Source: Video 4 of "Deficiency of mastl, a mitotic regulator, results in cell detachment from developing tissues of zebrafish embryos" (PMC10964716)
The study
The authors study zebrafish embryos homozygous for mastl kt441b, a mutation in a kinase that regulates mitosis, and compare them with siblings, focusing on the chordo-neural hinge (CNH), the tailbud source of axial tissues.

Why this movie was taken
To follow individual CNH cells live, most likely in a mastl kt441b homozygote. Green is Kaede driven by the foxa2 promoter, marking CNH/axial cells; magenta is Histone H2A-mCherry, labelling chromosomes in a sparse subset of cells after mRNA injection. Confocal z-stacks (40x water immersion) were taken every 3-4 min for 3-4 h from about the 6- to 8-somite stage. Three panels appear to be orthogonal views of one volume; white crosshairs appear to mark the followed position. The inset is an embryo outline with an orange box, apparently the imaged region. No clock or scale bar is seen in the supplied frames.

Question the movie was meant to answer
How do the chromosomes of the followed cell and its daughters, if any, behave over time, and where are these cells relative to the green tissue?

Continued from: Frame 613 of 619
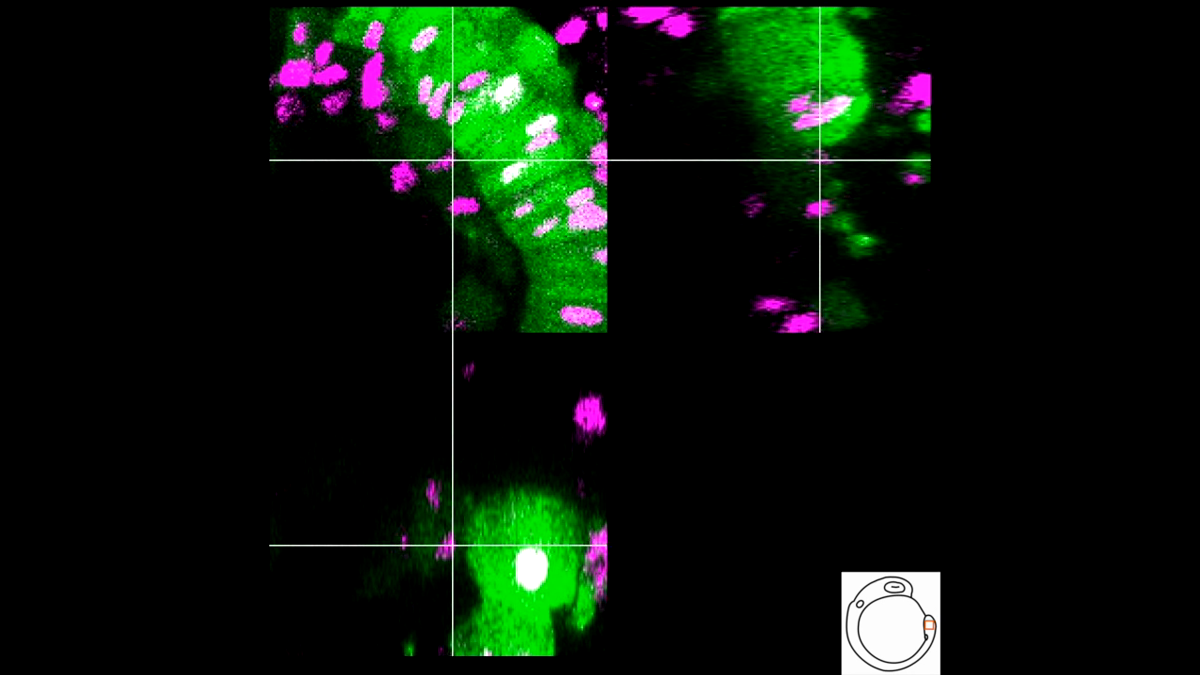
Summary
Midline progenitors around the CNH supply notochord, floor plate and hypochord [PMC13615686]. Kaede reports current or recent foxa2 promoter activity, and H2A-mCherry shows chromatin in scattered cells. The 619 frames hold 62 imaging steps of 3-4 min, so times are rough. The followed cell began at the Kaede-rich margin (frame 1) and by about 1 h lay outside it, in its own faint Kaede envelope. Its chromatin formed a probable plate, then two parallel bars (frames 191-203), and its Kaede envelope parted into two halos (frames 231-281, by about 1.4-1.9 h). These daughters drew together (frame 313), then separated again (frame 381). The crosshair cell kept a small, irregular nucleus and repeatedly approached and left the axis without joining it (frames 413-613). A companion movie shares the opening of this one, then follows the partner: it also stays outside the axis, as a separate, faintly Kaede-positive cell with a fuller nucleus, to the end. The field was reframed several times (frames 111, 211, 321, 421 and 521), so identity across those jumps is less secure. Axial cells with flattened nuclei lay in transverse stacks, probably forming notochord. Mastl loss could explain abnormal segregation, but genotype is uncertain and no identified sibling is shown.

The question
The movie answers this fairly well. The followed cell very probably divides: bars part along one axis around frames 191-223, and by frame 281 each chromatin body sits in its own halo with a dark gap between. Slow separation, clumpy bodies and unequal nuclei fit missegregation; Mastl-null mouse cells show misaligned chromosomes, anaphase bridges and failed cytokinesis [PMC5025047], but here the two cells do part. Oblique sectioning could produce some of the irregularity, and the small specks did not persist. Early death looks unlikely, because both daughters remain as single nuclei for roughly two hours after the split. The pair of parallel bars inside the CNH was not a division, since they stay as neighbouring flattened nuclei. Location is clear: the cell starts at the domain's edge (frame 1), and both daughters end outside the axis. Without an identified sibling, the movie cannot attribute this to mastl.

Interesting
1. A weakly Kaede-positive cell leaves the CNH margin, divides, and neither daughter enters the notochord. It could have lost midline fate, been excluded because it was damaged, or be a normal border cell; floor plate and hypochord cells normally stay beside the CNH and migrate along the notochord [PMC12309693]. I am confident of the location, unsure of the cause. Photoconverting Kaede in single margin cells, then staining for fate and active caspase-3, in siblings and mutants, would test this.

2. The daughters separate, reunite and separate again, and faint Kaede fills the gap between them as they meet (frame 313). Crawling, tissue shear or a lingering cytoplasmic bridge could do this. I am confident of the changing spacing, unsure of the bridge. A membrane reporter with a midbody marker, tracked relative to neighbouring nuclei, would distinguish these.

3. Axial nuclei lie in orderly transverse stacks nearby (frame 461). If this is a homozygote, notochord intercalation may tolerate defective division, perhaps because the tailbud divides little [PMC13615686] or retains maternal Mastl. I am confident of the stacking, not the explanation. Comparing cell shape, intercalation and division rate between genotypes, with mosaic transplants, would test it.

